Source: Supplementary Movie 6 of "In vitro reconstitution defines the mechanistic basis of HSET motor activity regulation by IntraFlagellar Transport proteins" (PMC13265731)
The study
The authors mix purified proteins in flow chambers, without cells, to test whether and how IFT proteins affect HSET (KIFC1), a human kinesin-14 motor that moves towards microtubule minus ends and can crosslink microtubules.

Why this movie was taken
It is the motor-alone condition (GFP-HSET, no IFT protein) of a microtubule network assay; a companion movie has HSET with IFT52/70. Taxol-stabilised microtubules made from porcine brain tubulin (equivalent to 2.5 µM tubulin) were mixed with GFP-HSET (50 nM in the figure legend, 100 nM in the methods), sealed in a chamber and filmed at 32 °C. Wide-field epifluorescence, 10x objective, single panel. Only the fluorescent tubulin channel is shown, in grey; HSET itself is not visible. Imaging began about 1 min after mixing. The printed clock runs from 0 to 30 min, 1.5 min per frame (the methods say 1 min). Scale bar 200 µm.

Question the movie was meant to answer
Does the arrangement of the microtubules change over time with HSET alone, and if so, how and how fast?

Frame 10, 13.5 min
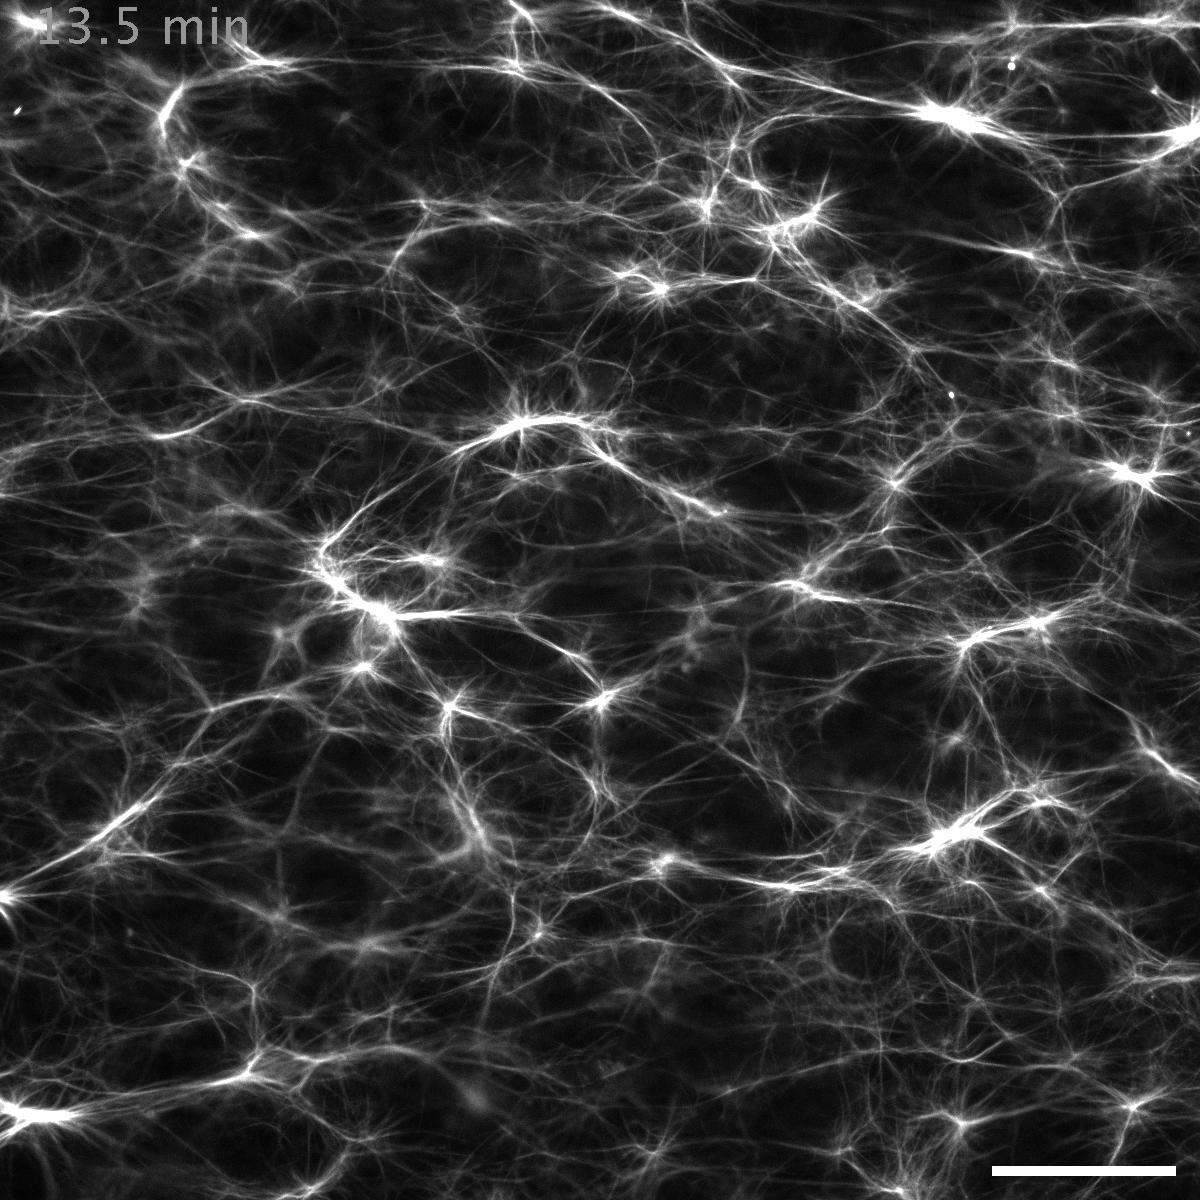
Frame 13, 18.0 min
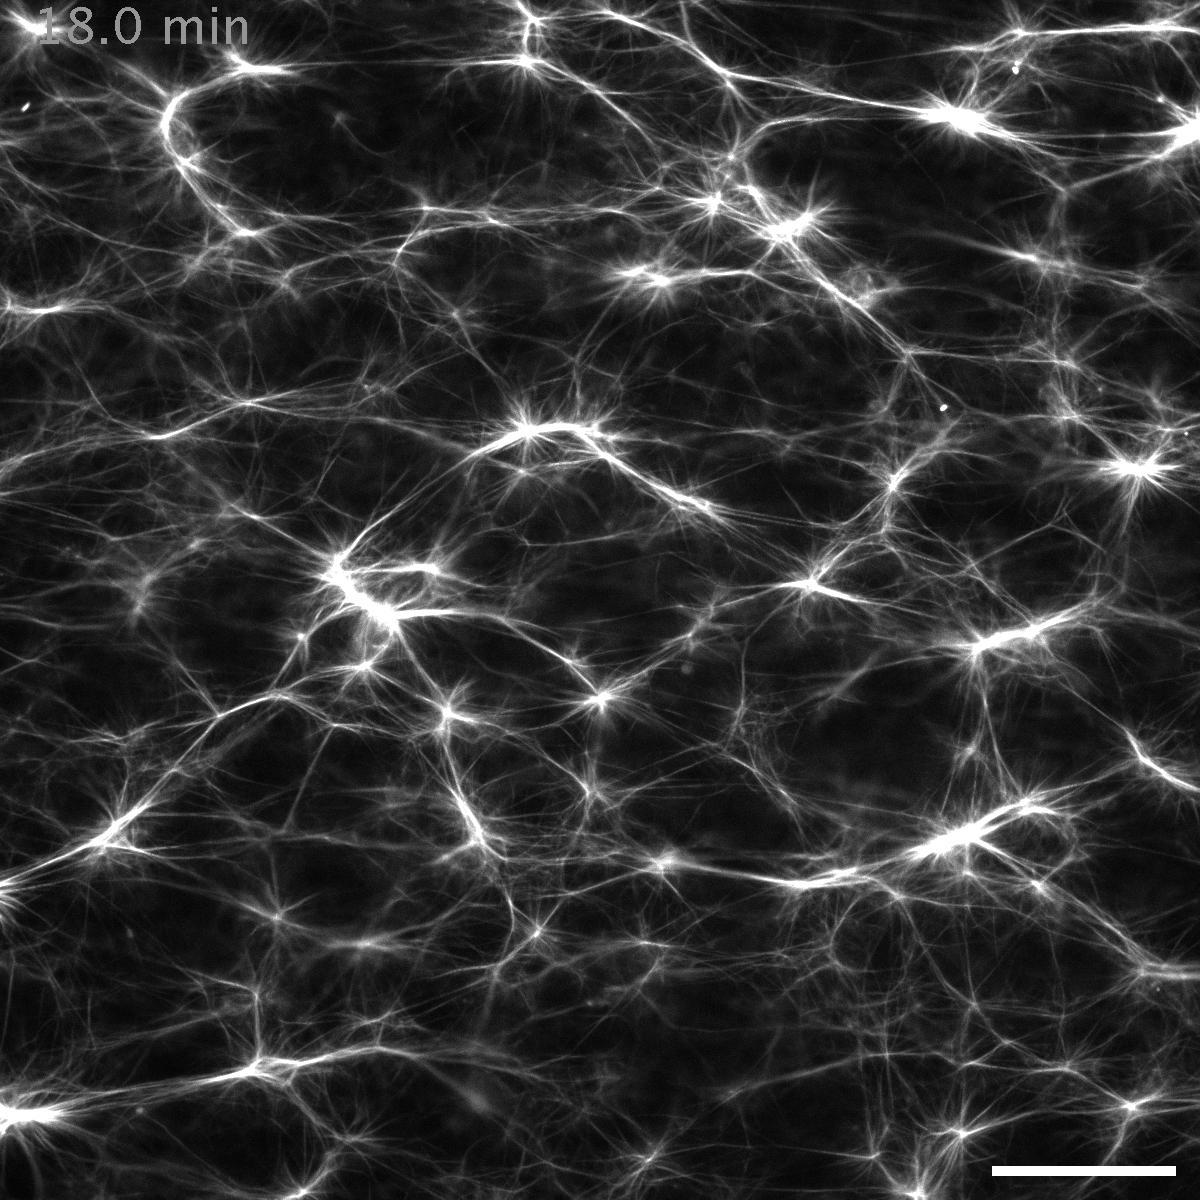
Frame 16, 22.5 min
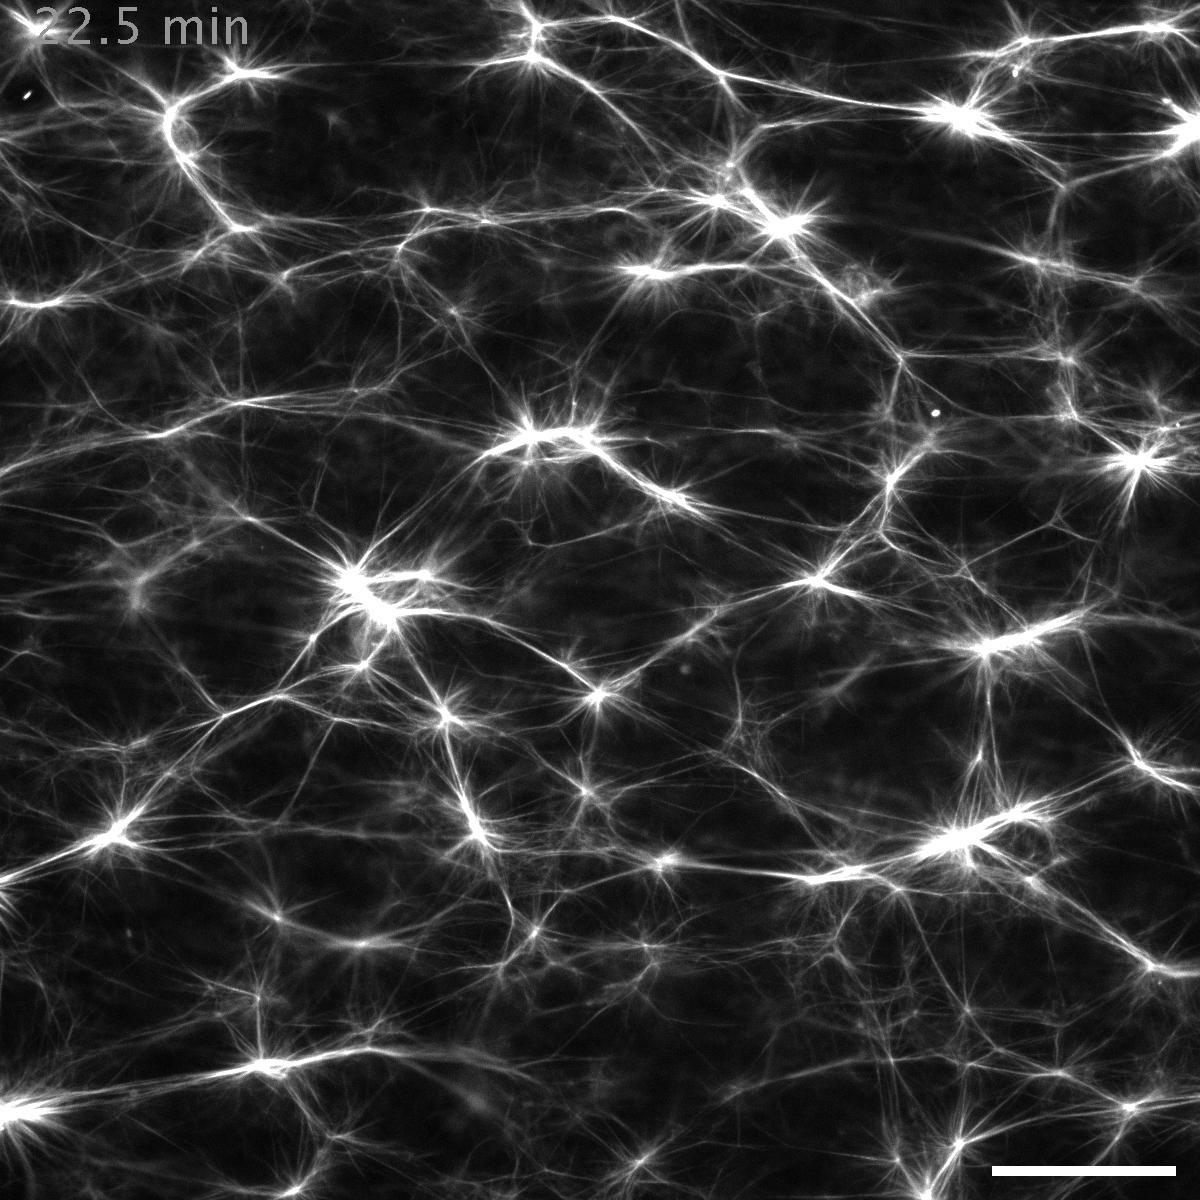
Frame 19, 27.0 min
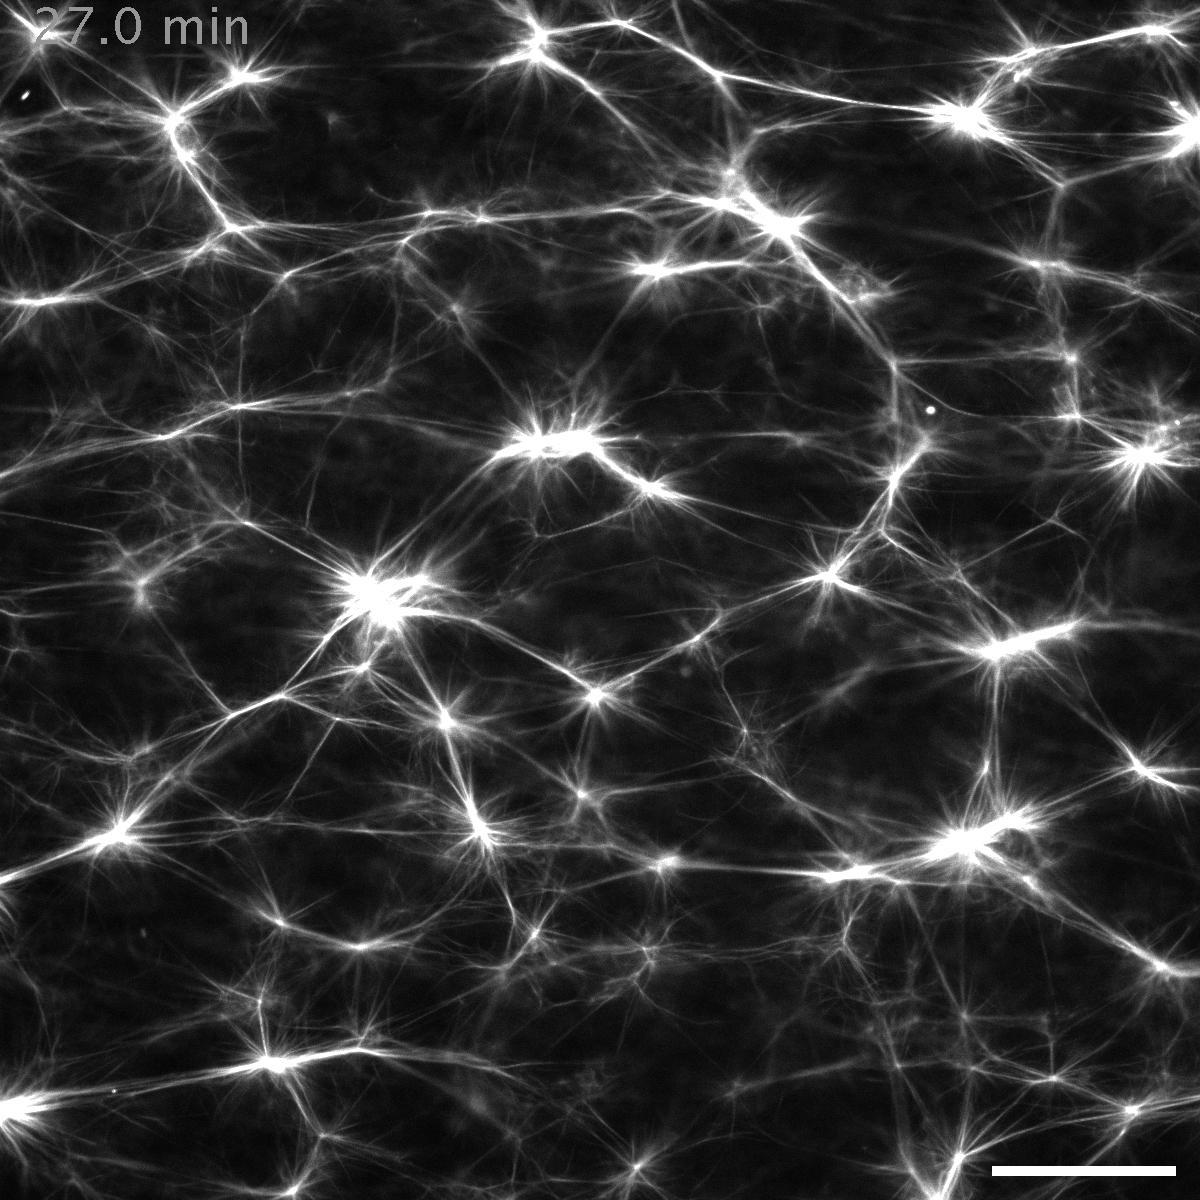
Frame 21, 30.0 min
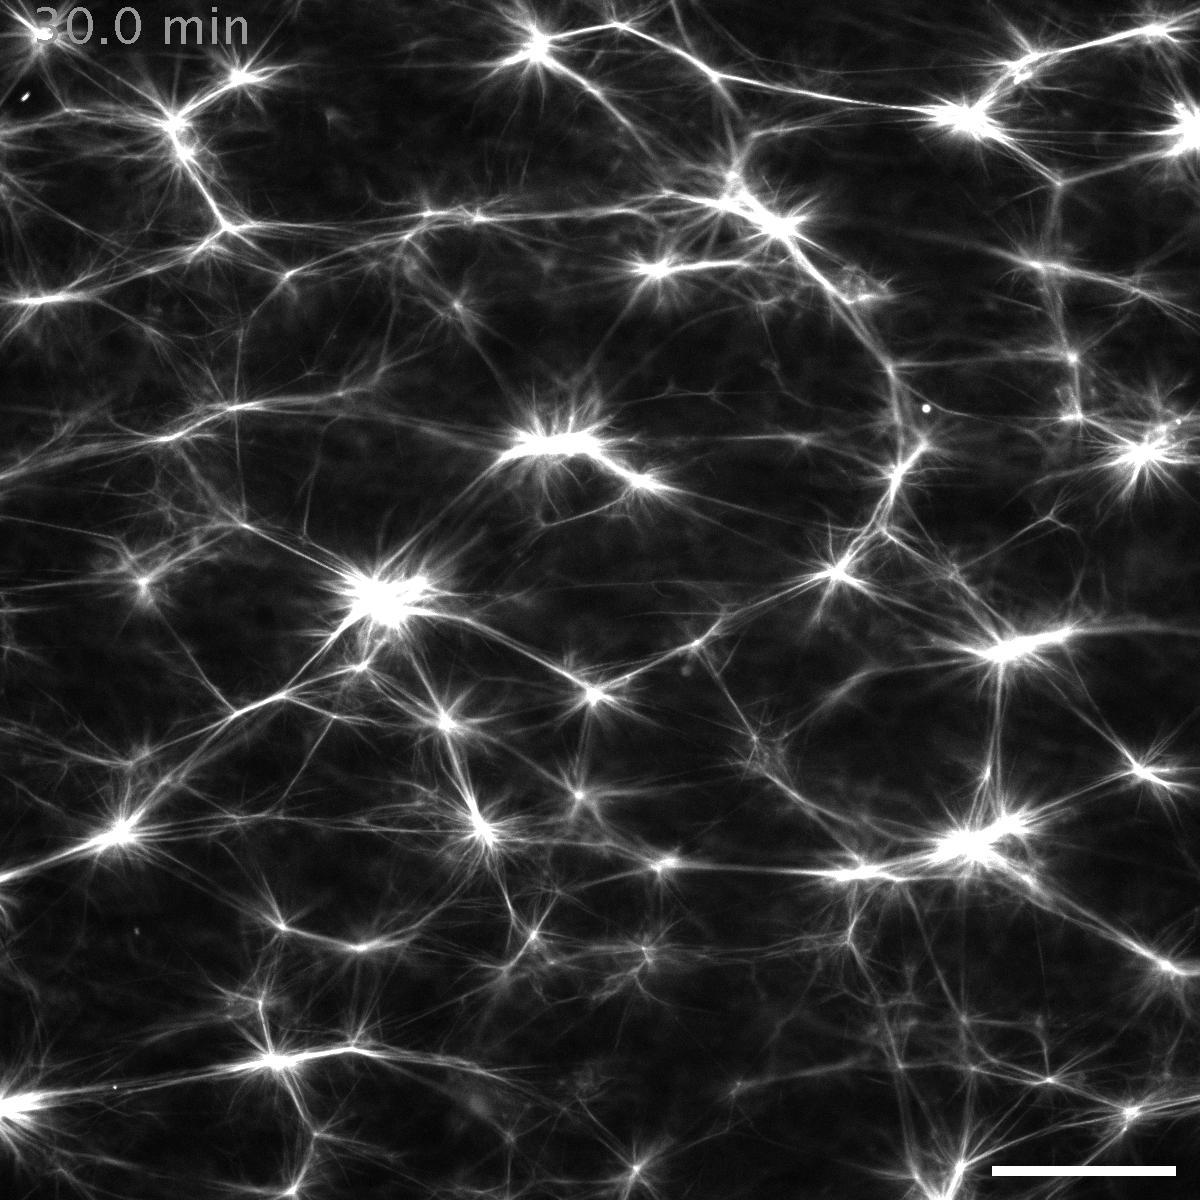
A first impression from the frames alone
A bundle turns into a line of bristles (a palisade) instead of a point aster, then stops shortening. Seen: the arch begins as strands running along its axis. By about frame 16, fine filaments stick out nearly perpendicular on both sides along much of its central section, and by frames 19-21 it is a dense bar with bristles along its length. The bar's length hardly changes at the end, while the far tip keeps moving toward it and the focus left of centre rounds up into a compact aster. Inference: HSET may gather filament ends along a line, so axial filaments are rotated or replaced by perpendicular ones with their ends in the bar. Such a bar may lack the antiparallel axial overlaps needed to shorten, making it a stalled state different from a point aster. The notes mention bristles but do not explain why one structure stays linear while a nearby one becomes round.

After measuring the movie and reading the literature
Bristled bar forms from merging microtubule strands
In a network of microtubules pulled together by the motor HSET, one strand ends as a bristly bar instead of a round star; it grew from neighbouring star-like foci and a side strand drawing together, and part of it was still shortening when the film ended.

The tests that would settle this cannot be run: the bar's core is saturated, and the movie has no motor or polarity channel. Nor is the bar seen to round up before the film ends.

The shape itself is real. One arch in this HSET-only movie becomes a bright bristled bar, with a transverse upper flank in 7 of 7 frames from 15 to 21. But the bristles did not replace axial filaments from frame 16. Transverse filaments dominate the upper flank by frames 8-12, and the left focus has spokes at frame 6. The lower flank is not transverse: axial at first, then near random. A single-frame orientation score is also unexceptional against random segments. What changes later is that a lower parallel strand with its own focus closes onto the arch over frames 14-20.

'Stops shortening' is partly right. Measured at bristle bases, the left two-thirds of the bar shortens steadily, 43 to 33 pixels over nine minutes and still 2.4% per minute at the end. The right third shows no steady shortening after frame 16, and the full span is flat over frames 19-21. My first estimate of 4.1% per minute used marks farther from the bar and was too high. Of 34 checked links in the field, 24 shorten, with a median of 1.3% per minute, so the bar is ordinary. A flat late outline is not special either: the compact aster beside it is equally flat, while the whole network nears a plateau.

The best reading is a chain of foci and strands partly merged. All 9 elongated cores in this movie become less elongated from frame 15 to 21, though only 6 of 9 become shorter and only 1 of 9 falls below aspect 2. In the HSET + IFT52/70 movie 7 of 10 become less elongated and 3 go the other way. There, one link in a chain lengthened slightly while its neighbour shortened. Merging is therefore seen here, and completion is inferred. In the paper's motor image, from another field and condition, HSET sits in discrete spots at aster centres.

The bar is visible in Fig. 5a, whose field is reused in Supplementary Fig. 3a, without comment. The nearest paper opened reports kinesin-4 asters merging into elongated wormlike structures and bilayers; HSET asters are known to fuse, and extract networks contract to a fixed density. What remains new is modest: one similar-looking bar with HSET alone, its internal order unproven. Unsaturated GFP-HSET imaging with polarity marks beyond 30 minutes would decide.

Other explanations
1. A line-shaped gathering of minus ends (wormlike aster) that contracts slowly or in part: about 0.2. For: transverse upper flank in 7 of 7 frames, elongated shape kept to the end, right third stationary, kinesin-4 precedent. Against: lower flank not transverse, foci and strand merging visible before the bar.

2. A stalled palisade lacking axial overlaps, as the first reader proposed: about 0.07. For: the right third shows no shortening at frames 17-21. Against: the left two-thirds still shortens at 2.4%/min, near the 75th percentile of links; transverse filaments came first. The plateau is also network-wide: the compact aster outline is flat as well and image contrast levels off, 0.98 to 0.99 in the last frames. Overlaps cannot be seen.

3. Axial filaments rotating to perpendicular: under 0.05. Bristles predate the bar. The core reads axial, about 0.9, but this is unreliable once saturated.

4. Display artefact alone: about 0.03. Saturation hides the core, but bristles lie outside it.

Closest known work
Nearest: PMC9835929 (opened, passages). Kinesin-4 with stabilised microtubules: asters merge into elongated wormlike structures; contracted networks end as bilayers with microtubules protruding from both sides of a motor sheet. Same: merging asters give elongated bristled bodies. Differs: plus-end motor, motor imaged. Left as new: only that a similar-looking elongated bristled body occurs with HSET alone, with the internal organisation unproven.

PMC9388136 (opened, passages): HSET networks contract to minus-end asters, touching asters fuse; no bars in the passages read.

PMC4764591 (opened, passages): taxol microtubules in frog extract, asters fuse, networks of aster-like structures contract to a constant final density, which offers an ordinary reason for a late plateau. Dynein-driven.

PMC6037785 (opened, passages): HSET gives bundles, not asters, from preformed microtubules without soluble tubulin, and mixed shapes with 2 µM tubulin.

PMC10014072 (abstract opening only): motor properties set assembly structure.

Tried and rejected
Optical-flow points drifted inside saturated signal. A first tracking script failed. Template marks above the bar gave 4.1%/min; replaced by bristle-base tracking, which gives 2.3-2.9%/min and shows a stationary right third. The claim that the bar shortens faster than most links was dropped. The earlier link set (61 links) was replaced by a forward-backward-checked set of 34. Lower-flank orientation at fixed distance was contaminated by the bar edge and redone. Snapshot specificity of the orientation score was rejected. Core aspect counts are threshold-dependent and jump when cores join. Searches found no direct report of a line-shaped HSET aster.

